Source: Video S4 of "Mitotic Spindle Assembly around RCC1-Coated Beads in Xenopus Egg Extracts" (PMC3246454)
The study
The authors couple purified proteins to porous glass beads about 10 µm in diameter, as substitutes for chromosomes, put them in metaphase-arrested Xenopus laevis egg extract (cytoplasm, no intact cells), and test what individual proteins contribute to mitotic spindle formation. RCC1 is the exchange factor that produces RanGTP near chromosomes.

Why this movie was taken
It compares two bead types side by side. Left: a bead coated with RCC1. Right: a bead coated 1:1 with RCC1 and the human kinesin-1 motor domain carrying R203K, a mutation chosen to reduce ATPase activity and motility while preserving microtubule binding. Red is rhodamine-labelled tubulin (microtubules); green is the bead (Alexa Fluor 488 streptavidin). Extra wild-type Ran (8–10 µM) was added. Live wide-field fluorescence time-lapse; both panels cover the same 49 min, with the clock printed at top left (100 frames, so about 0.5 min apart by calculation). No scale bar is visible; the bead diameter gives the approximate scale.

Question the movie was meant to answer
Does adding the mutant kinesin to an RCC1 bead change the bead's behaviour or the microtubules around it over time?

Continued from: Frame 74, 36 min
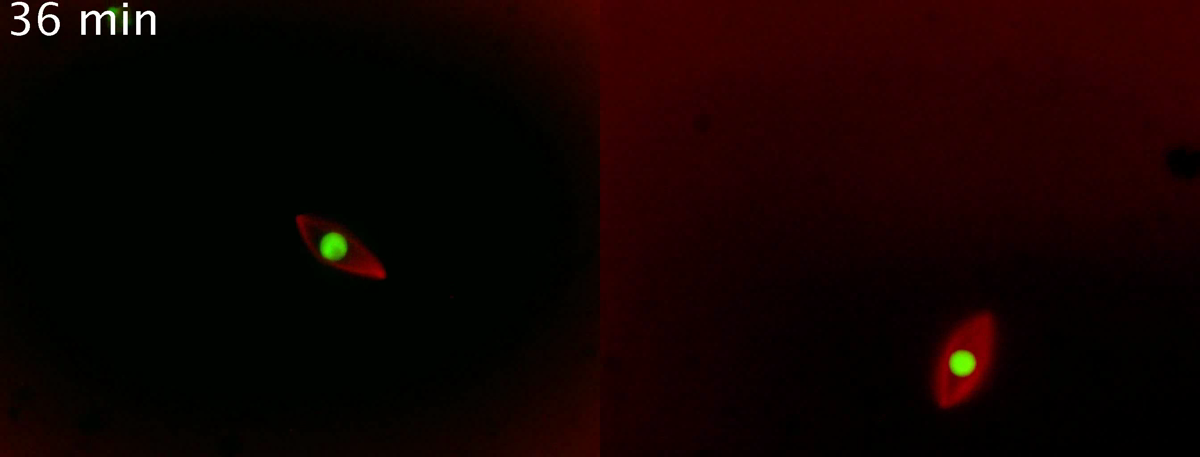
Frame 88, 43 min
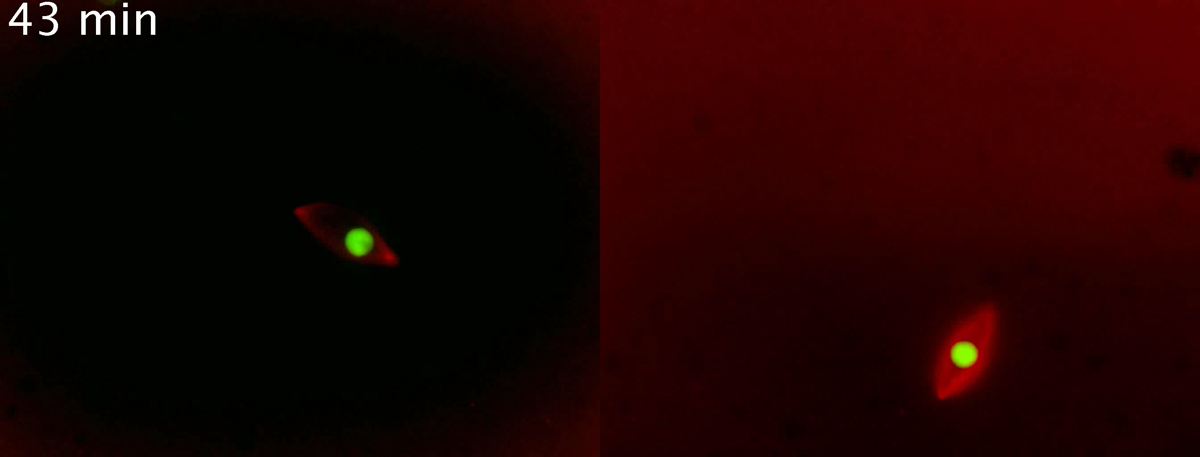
The RCC1 bead makes a third clear crossing, back to the side it left at 34 min. It edges outward to a little over 4 µm by about 37 min, then returns to mid-spindle by 38–39 min at about 3.5 µm/min, the fastest part of this swing. There it slows and hovers within about 1 µm of centre until 40 min, then continues at roughly 2 µm/min to about 5 µm toward the other pole by 43 min, its farthest excursion yet. Flux drag could account for the outward part, but it would oppose the faster inward return. Switching dynein engagement, squeezing by bundles, or pushing by growing microtubules could drive that return. The pocket behind the bead stretches out, and the flank signal looks thinner at 43 min; the bead's edge stays equally sharp, which makes a large focus change less likely.

The RCC1 spindle turns by under 10° but lengthens further, from about 40 to 44 µm, while the bead slides much farther than either pole moves, so the bead is again moving within the array.

The RCC1–kinesin bead stays within 1–2 µm of mid-spindle while both drift about 3 µm together. That tracking fits coupling by the mutant heads, with confinement still possible; its brighter array follows the surrounding extract.

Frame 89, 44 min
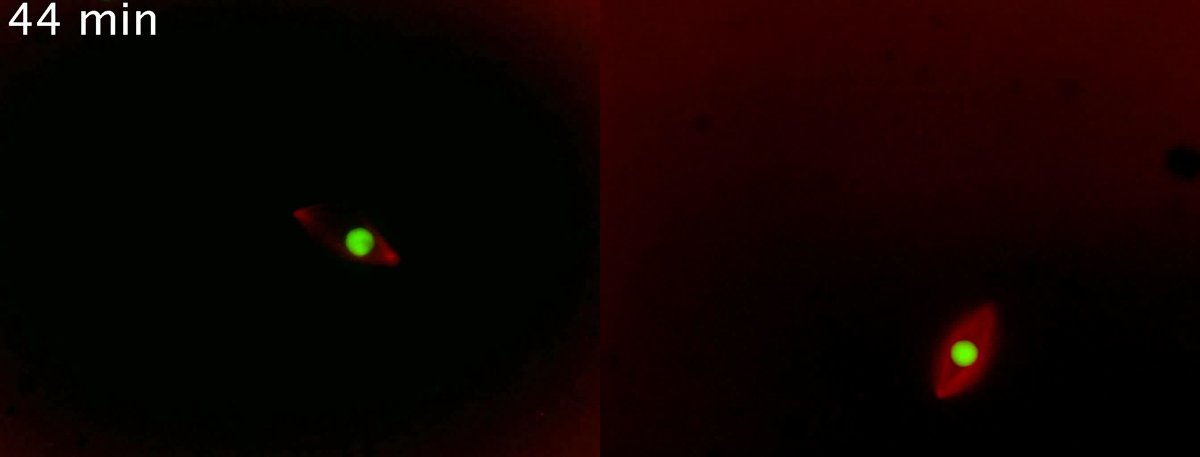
The RCC1 bead pauses at the far end of its swing. It stays about 5 µm off mid-spindle, close to the pole it reached at 43 min, while both poles keep their positions. Outward pull and resistance from the converging bundles may be balanced there, or the bead may simply be wedged where the array narrows; a half-minute stall cannot separate these. Behind the bead, tubulin signal along one flank is fainter again, leaving the opposite flank as the clearer link to the far pole. That might be a bundle thinning or shifting sideways, which would weaken any pull back toward the centre, but the whole array is dim here and focus could produce the same look.

The RCC1–kinesin bead stays at mid-spindle in an unchanged outline, so this interval adds nothing on gripping versus confinement. Its tubulin signal falls with the surrounding extract, as in earlier fluctuations, and does not indicate depolymerization.

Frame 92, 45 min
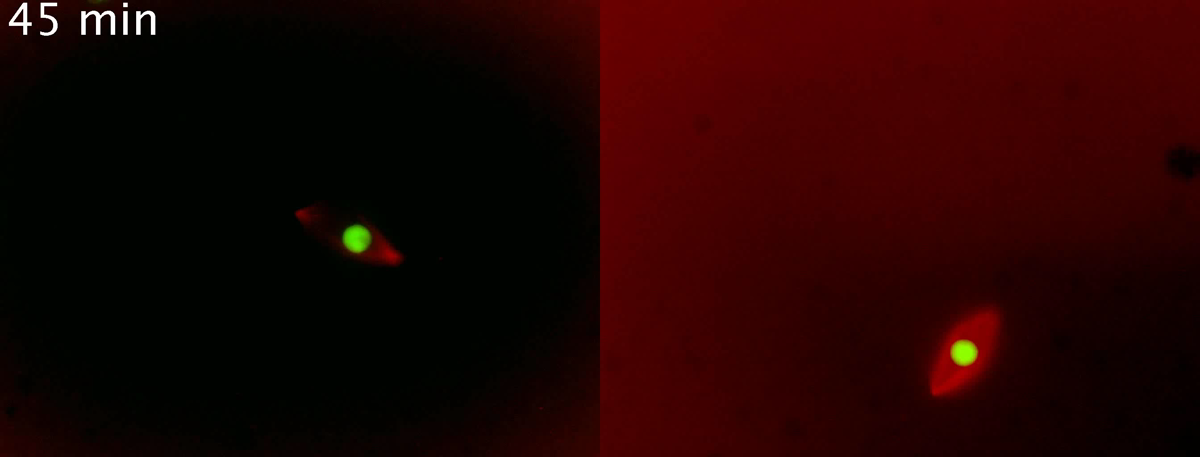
The RCC1 bead ends its pause and starts back toward mid-spindle, so it was not permanently wedged where the array narrows. It retreats gradually by about 1.5–2 µm, slower than its fastest swings. The nearby pole meanwhile extends outward by roughly 1 µm, so the bead's offset falls from about 5 to nearly 3 µm, and the tubulin-filled region between bead and pole lengthens. Flux would oppose this inward step. Dynein on the bead may have let go on the near side, or converging bundles may be squeezing the bead back. The fainter flank behind it does not recover clearly, so the retreat does not obviously depend on a stronger bundle there.

The RCC1–kinesin spindle rotates by roughly 5–7° around its bead, which stays at mid-spindle. Coupling by the mutant heads or confinement by the fuller array would both allow this. Tubulin signal rises across spindle and surrounding extract together, so it does not show new polymer.

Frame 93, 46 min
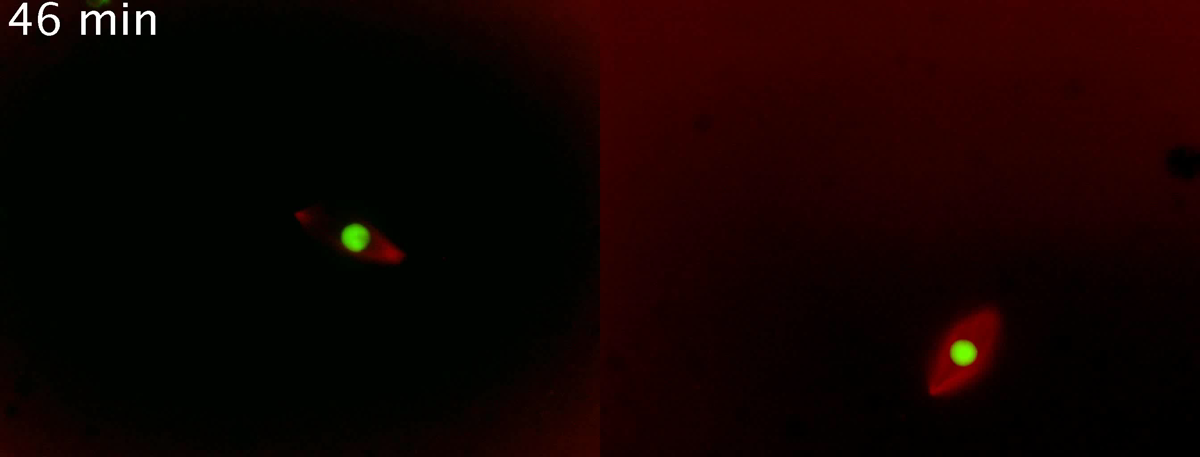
The RCC1 bead keeps returning toward mid-spindle at an unchanged pace. It moves about 0.7 µm further in over this half-minute, as it did in each of the two steps before, while the nearer pole shifts outward and sideways by about 1 µm, so the bead's offset falls from nearly 3 to roughly 2 µm. The outward force that carried the bead to its far point has not re-engaged, and a steady pace of about 1.5 µm/min in viscous extract means that something still drives it inward, whether dynein working toward the other pole, squeezing by the bundles, or pushing by the better-filled nearer half-spindle. The space behind the bead stays tubulin-poor, and the nearer half-spindle still holds most of the tubulin signal.

The RCC1–kinesin bead and its spindle do not visibly change, so gripping and confinement remain unseparated. Tubulin signal falls across the surrounding extract as well as the array, which again does not indicate depolymerization.

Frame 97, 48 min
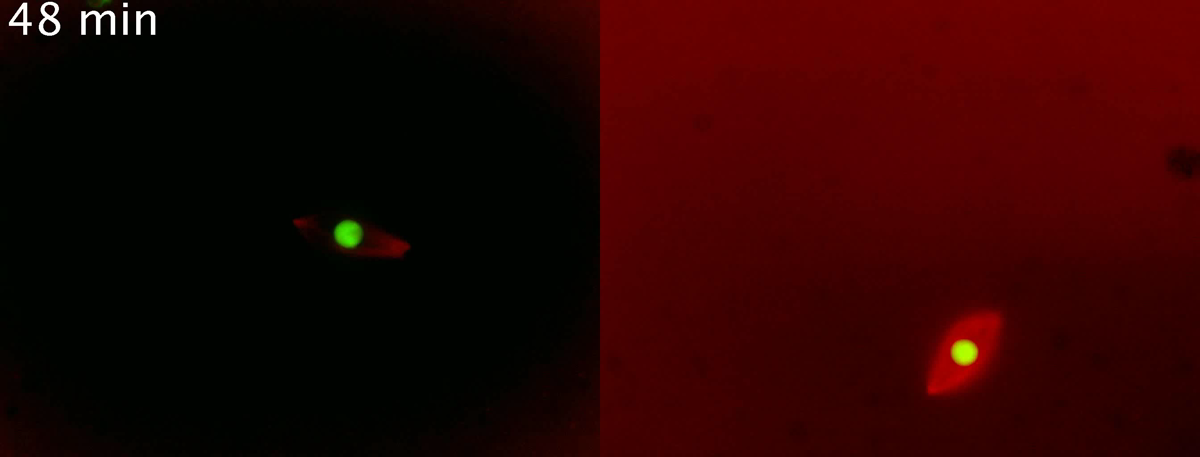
The RCC1 bead passes mid-spindle for a fourth time, ending about 1.5 µm toward the opposite pole. Its return slackens near 46–47 min, then it makes roughly half of its 3 µm move in the last half-minute. A bead in this viscous cytoplasm cannot coast, so a force must still act at the centre. Squeezing by converging bundles could restore the bead to the widest part of the array but would not readily push it further. The bead is moving out of the half-spindle with most of the tubulin signal and into one with less than half as much, so pushing by growing microtubules on the fuller side fits as well as newly engaged dynein on the sparse side. The spindle turns by about 8° at nearly constant length.

The pole of the fuller half-spindle also splits: its single tip becomes two short points by 47–48 min. Pole focusing is known to rely on dynein bundling minus ends, so focusing has probably weakened there, though the movie does not report motors.

The RCC1–kinesin bead stays at mid-spindle in an almost unchanged array, a contrast that still fits damping by the mutant heads or confinement. Its tubulin signal brightens with the whole extract, so no microtubule gain is shown.

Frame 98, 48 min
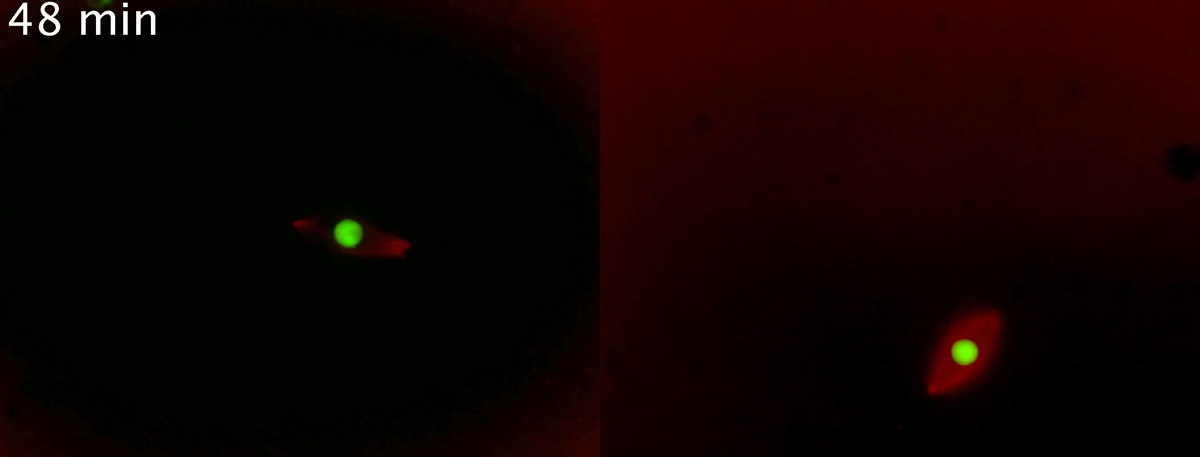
The RCC1 bead stops just past mid-spindle. It holds its position a little over 1 µm toward the pole it had been approaching, and both poles stay in place to within measurement error. In viscous extract, a bead that covered more than 1 µm in the preceding half-minute and now stands still has lost its net force, through detachment or a new balance. This weakens my preference for newly engaged dynein as the cause of that last step, because a sustained pull should have carried the bead further. Squeezing toward the widest part of the array, with a small overshoot from uneven bundles, fits about as well, although one still half-minute cannot decide.

The RCC1–kinesin bead also stays at mid-spindle with its array outline unchanged, so this interval adds nothing on gripping versus confinement. Its tubulin signal dims along with the whole extract, which does not indicate depolymerization.

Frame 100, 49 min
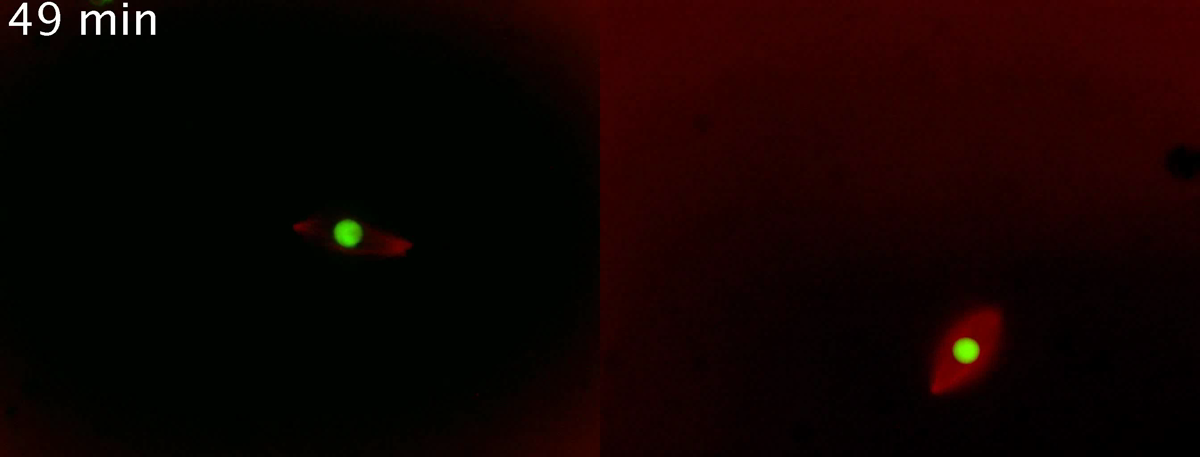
The RCC1 bead stays just past mid-spindle without starting a new swing. It moves outward by nearly 1 µm and then comes most of the way back, leaving its offset near 2 µm while the poles hardly move and the fuller pole stays split. Such jitter without net travel fits balanced or disengaged motors, or a bead resting loosely where the array is widest. Similar pauses ended in new swings, so this need not be permanent centring.

The RCC1–kinesin bead and spindle shift together by less than a micrometre, leaving the bead at mid-spindle. This last interval adds little, but over 49 min the RCC1 bead crossed its spindle repeatedly while the kinesin bead stayed near centre. Added R203K heads therefore go with steadier positioning, probably by coupling the bead to microtubules with little motility. With one spindle each, and a fuller array around the kinesin bead, confinement or spindle-to-spindle variation remains possible.

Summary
RCC1 on each bead makes RanGTP, which in egg extract is known to release assembly factors that nucleate microtubules. Motors are known to sort these into two poles without centrosomes. Both spindles existed at 0 min, so the movie shows maintenance, not assembly.

The RCC1 bead slid within its array. It made repeated excursions of 3–4 µm toward one pole in the first 15 min, paused 2–3 µm off-centre around 16–20 min, and crossed mid-spindle at about 21–22, 35–36, 38–39 and 47–48 min, with near-returns to centre at 25–26 and 30–31 min. It reached about 5 µm off-centre at 43–44 min. Poleward flux could help carry it outward but not inward, so switching dynein engagement, pushing by growing microtubules or squeezing by converging bundles probably contributes. Its spindle turned by about 85°, lengthened from about 32 to 45 µm and thinned, mainly in one half after 40 min, and one pole split in the last minutes.

The RCC1–kinesin bead stayed within 2 µm of mid-spindle for 49 min, moving with an array that remained broad and lengthened only slightly, from about 36 to 40 µm.

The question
The movie answers this partly. For bead behaviour the contrast is clear in this pair: the RCC1 bead lies toward one pole at 14 min, the other at 23 min and far off-centre at 44 min, while the RCC1–kinesin bead is near mid-spindle in all three frames. For microtubules, the RCC1–kinesin array is fuller at 0 min and stays filled to 49 min, whereas the RCC1 array becomes faint around its bead. The R203K heads probably couple the bead to microtubules with little motility. Two other movies of the study help. A bead carrying RCC1 plus EB1 still swings 4–6 µm, so a second protein on the bead does not by itself stop oscillation. With kinesin-1 that is not described as mutant, the array collapses to one side of the bead, so low motility probably matters. One spindle each, a starting difference between arrays and unmeasured RCC1 density still leave confinement, RCC1 dose and spindle variation as alternatives.

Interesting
1. The RCC1 bead reverses direction repeatedly without kinetochores. Non-kinetochore forces may suffice for oscillation. The movement is certain, its cause unknown. In the study's monopolar movie an RCC1 bead leads while its microtubules trail, away from the pole, so pushing deserves as much weight as dynein pulling. Dynein inhibition (p150-CC1), Eg5 inhibition, which stops flux, and damped microtubule growth could separate these.

2. The RCC1 spindle lengthens and thins while its poles remain visible. The short-term flicker around the RCC1–kinesin spindle is a baseline shift, but the RCC1 array's tubulin signal falls by about two thirds over 49 min while its surrounding extract falls by roughly half, and by 46–49 min one half-spindle holds less than half the signal of the other. Net microtubule loss on that side is therefore plausible. Confidence is moderate: the bead's edge stays sharp, but tilt, bleaching or separate display scaling could contribute. Confocal stacks normalized to free tubulin, with EB1 comet counts, would test it.

3. The RCC1 spindle turns by about 85°, while the RCC1–kinesin spindle ends only about 10° from its start. The oscillating RCC1 and RCC1–EB1 spindles in other movies also turn widely, so rotation may go with a loosely held bead. Extract flow is the alternative, but a bead cluster at the field's edge drifted mostly before 22 min, whereas the main turn came after 24 min, so simple bulk flow fits poorly. I am sure of the rotation but not that the coating matters. Tracer particles and many spindles of both types in one chamber would distinguish these.

